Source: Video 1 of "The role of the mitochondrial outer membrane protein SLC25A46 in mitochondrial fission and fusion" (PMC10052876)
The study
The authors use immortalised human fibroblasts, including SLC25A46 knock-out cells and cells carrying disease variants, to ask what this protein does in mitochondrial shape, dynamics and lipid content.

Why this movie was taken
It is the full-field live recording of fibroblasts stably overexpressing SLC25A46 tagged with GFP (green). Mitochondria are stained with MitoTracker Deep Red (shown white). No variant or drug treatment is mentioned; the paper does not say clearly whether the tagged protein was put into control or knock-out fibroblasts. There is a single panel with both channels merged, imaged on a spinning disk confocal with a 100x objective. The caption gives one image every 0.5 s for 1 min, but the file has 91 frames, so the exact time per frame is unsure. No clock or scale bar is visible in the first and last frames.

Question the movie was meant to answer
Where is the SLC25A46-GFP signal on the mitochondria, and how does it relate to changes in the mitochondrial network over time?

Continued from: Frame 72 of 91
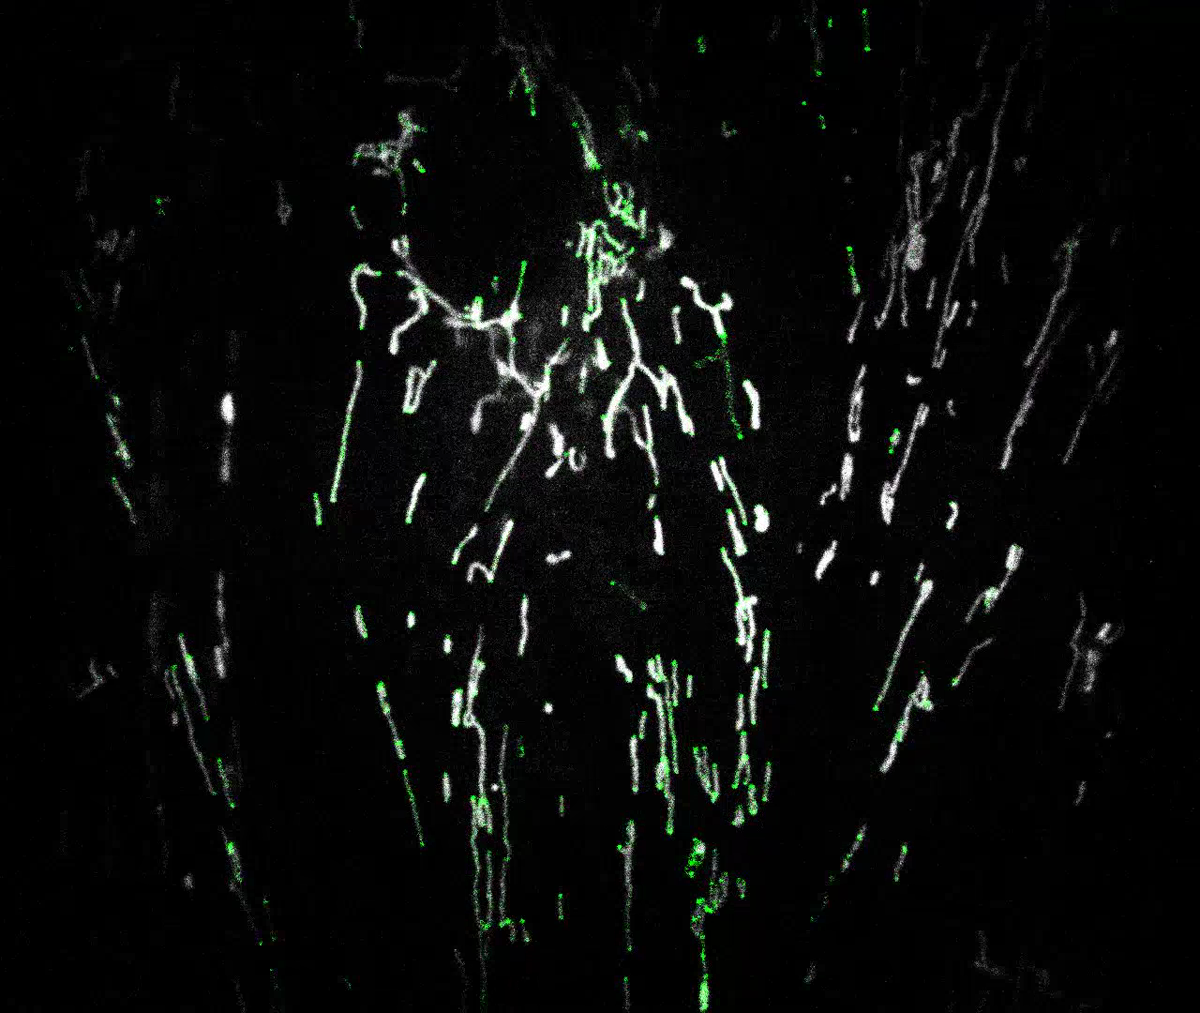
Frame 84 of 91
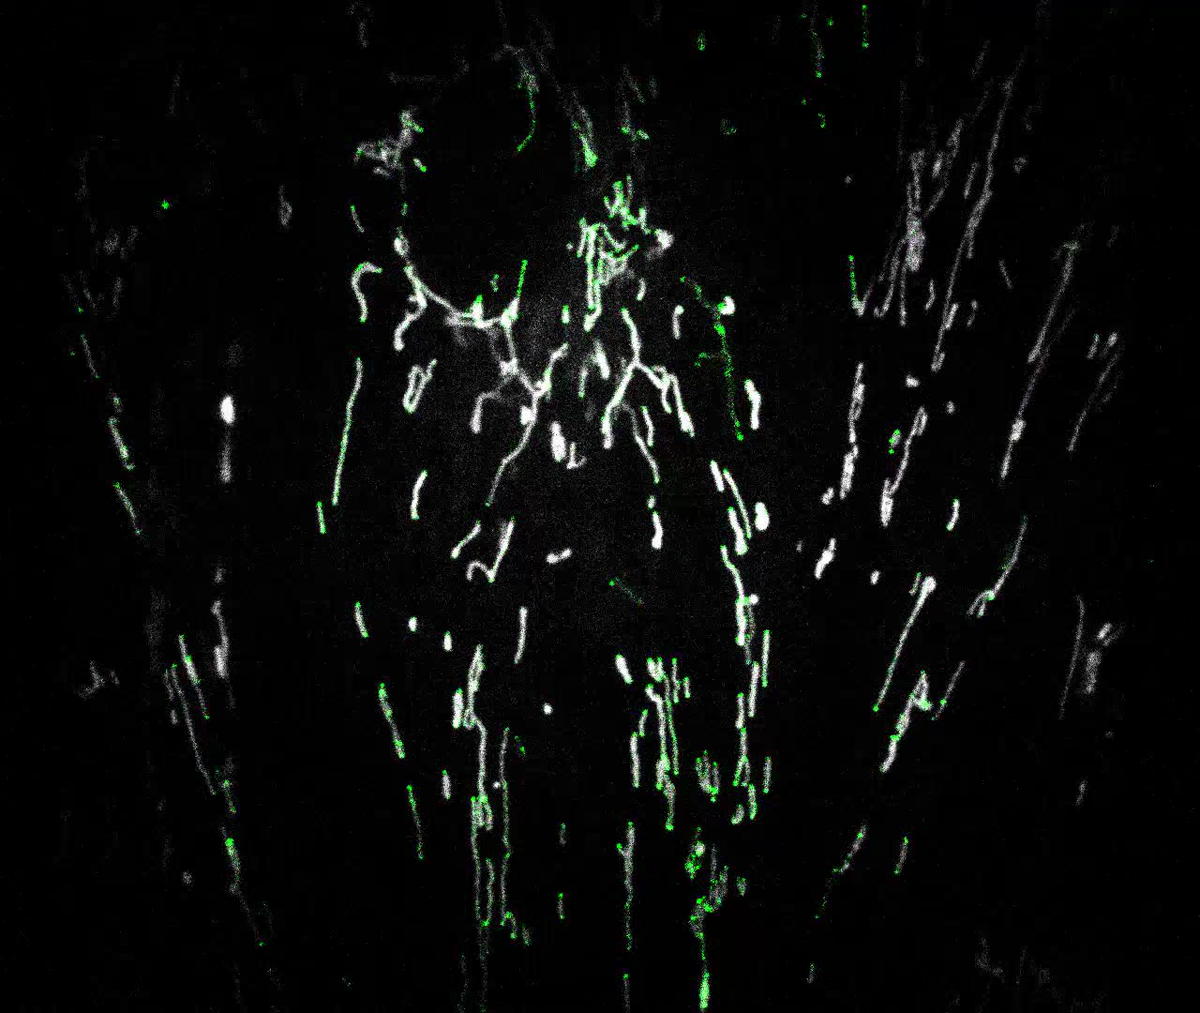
Loss of membrane potential, the likely cause of the dye loss, now reaches the tubule next to the branched segment that failed earlier. This tubule keeps its MitoTracker through frame 75, dims at frame 76 and has lost about three-quarters by frame 78. Its delay supports separate inner-membrane compartments, and so does a small side knob that stays bright through frame 84. A signal such as calcium or reactive oxygen may have passed between them, but shared light stress could also explain the sequence, and a tubule in the chain beside the centre fades as well from about frame 80. SLC25A46-GFP remains along both parts, and the focus at their former boundary persists, which suggests a stable site rather than a brief scission event.

A network tubule loses its side arm: the arm still meets the tubule at frame 76 and is clearly free by about frame 80. SLC25A46-GFP marked that branch point beforehand and stays on the arm's cut end.

The short rod bridges toward the U-shaped mitochondrion around frames 73–76, with a GFP-rich thread between them. By frame 78 the latter is free as an open L, while the short rod can no longer be told apart from the thick mitochondrion, so they may have fused or overlap. The long rod stays in contact with the arch. Farther out, a thick rod stretches into a thinner tubule, probably pulled along microtubules.

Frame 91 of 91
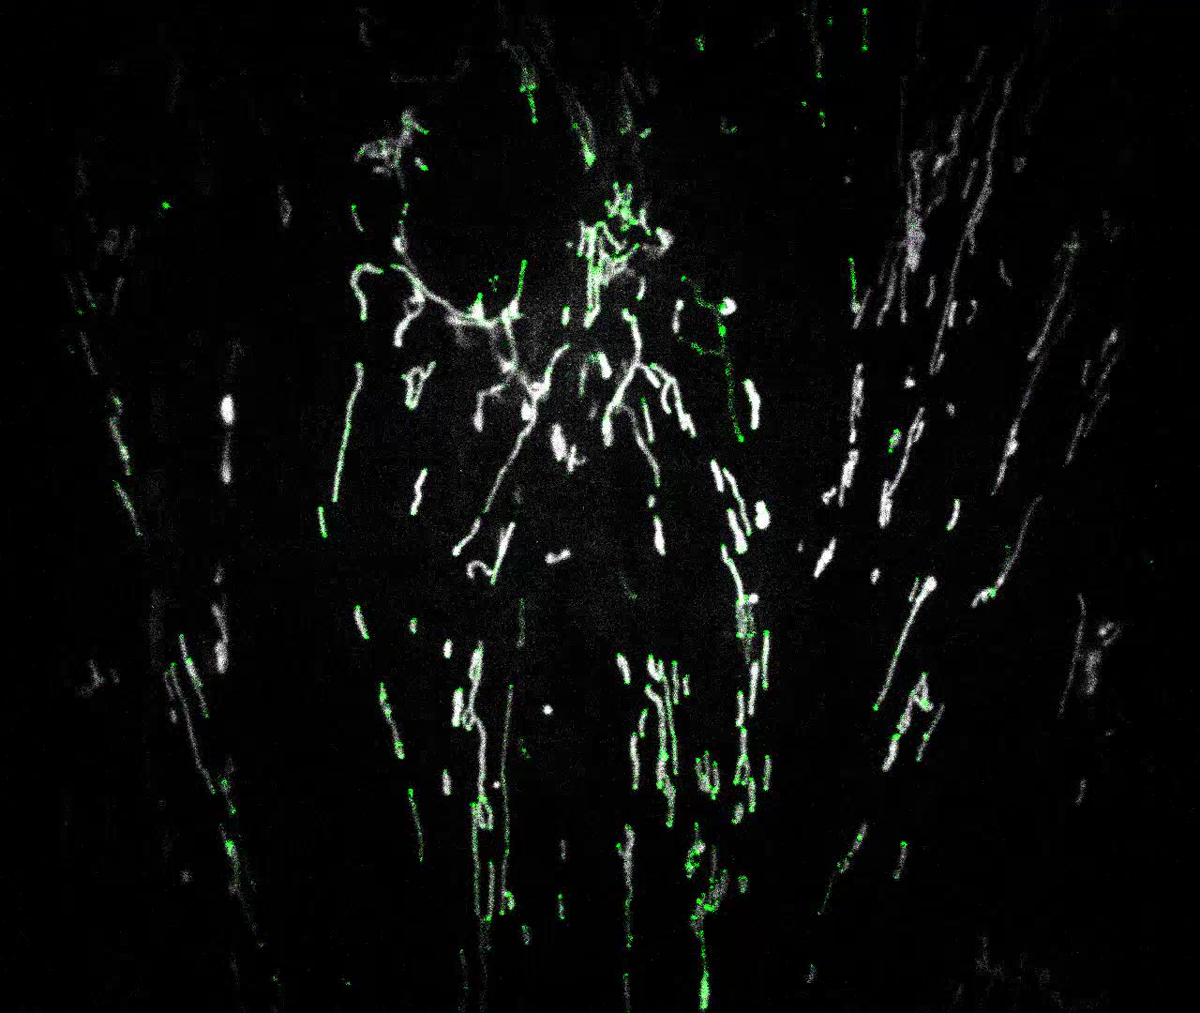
Single mitochondria keep losing MitoTracker, probably by depolarising. An isolated rod below the central network stays bright through frame 88, loses nearly half its dye at frame 89 and most by frame 91, leaving faint SLC25A46-GFP along its outer membrane. In the chain of mitochondria beside the centre, the lower part of one tubule dims abruptly at frame 91, next to the tubule that faded earlier, while its upper part stays bright. This again suggests separate inner-membrane compartments, and SLC25A46-GFP lies near the boundary.

Low dye does not stop movement: the depolarised branched segment extends its GFP-lined side arm into a thin hook, perhaps because motors use cytosolic ATP. The recovered curved mitochondrion and the neighbouring tubule tip draw close, but a narrow gap remains at frame 91, so no fusion is visible. The long rod and the arch are still in contact. Another long tubule extends toward the network with GFP at its leading tip. The dye-poor central mitochondrion never recovers; its GFP fades, perhaps as it leaves focus.

Overall, SLC25A46-GFP lines whole mitochondria and concentrates at tips, branch points and persistent foci. It was present beforehand at several sites that divided and on tips that made contact, but many foci saw no event.

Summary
Fibroblast mitochondria divide, dock, perhaps fuse, and travel, while each sealed inner-membrane compartment sets its own potential. Exact timing is unsure: 91 frames last about 45–60 s.

The central branched network kept its core while its edge changed. One tubule was cut between frames 5 and 6, a thin peripheral tubule by about frame 13, a hooked rod at frame 14, a long network tubule between frames 47 and 48, and a side arm came free between frames 76 and 80. A rod touched the network's edge from about frames 35–37 and parted at frame 42. A long rod met an arched mitochondrion at frame 70 and stayed in contact to the end.

MitoTracker dropped within a few frames in single mitochondria, probably through depolarisation: a network strand by frame 13 and a curved mitochondrion by frame 21, both of which recovered; a rounded mitochondrion by frame 43 and a central rod by frame 45, which did not; a branched segment from frame 66, and its neighbour from frame 76. SLC25A46-GFP remained on them at first, so their outer membranes persisted. Late losses continued to frame 91.

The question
The movie answers the question in part. SLC25A46-GFP lines whole mitochondria, as dye loss reveals in frames 25, 72 and 84, and concentrates at tips, branch points and spots along tubules. It was visible at the site before the cuts at frames 6, 13 and 14, lay beside the cut of frame 48 and marked the side arm's branch point, and usually stayed on one or both new ends. It also led on the tips that made contact at frames 35–41 and 70. Many similar foci persist from frame 1 without any event, so SLC25A46-GFP is often present at remodelling sites but does not predict them.

MitoTracker masks GFP in the merge, overexpression may alter its distribution, neither contact shows matrix mixing, and no DRP1 or mitofusin marker or comparison cell is shown, so the movie cannot establish a role in fusion or fission.

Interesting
First, neighbouring compartments lost dye in sequence with a sharp boundary (frames 65–78), and a small knob stayed bright through frame 91. Inner membranes may be sealed off where the outer membrane looks continuous. I am moderately sure. Matrix photoactivation and electron microscopy of the same cell could test this; TMRM, lower light and cyclosporin A would test depolarisation, phototoxicity and permeability transition. One mitochondrion rounded up before its dye left, which fits a permeability transition.

Second, the curved mitochondrion regained dye from about frame 38 with a gap to its neighbour in every frame examined, while the central one never did. Recovery probably does not need fusion; confidence is moderate, since a contact outside the focal plane is possible. TMRM with a photoactivated matrix marker would separate repolarisation from mixing.

Third, SLC25A46-GFP foci sat at several sites before they divided, and one focus resolved into two, one for each new end. They could be ER-contact or membrane-organising sites that become cut sites. Their presence beforehand is fairly certain; whether this exceeds chance is not, because foci are common. Endogenous tagging with ER, MICOS and DRP1 markers, and counting events at foci against events elsewhere, could test this.

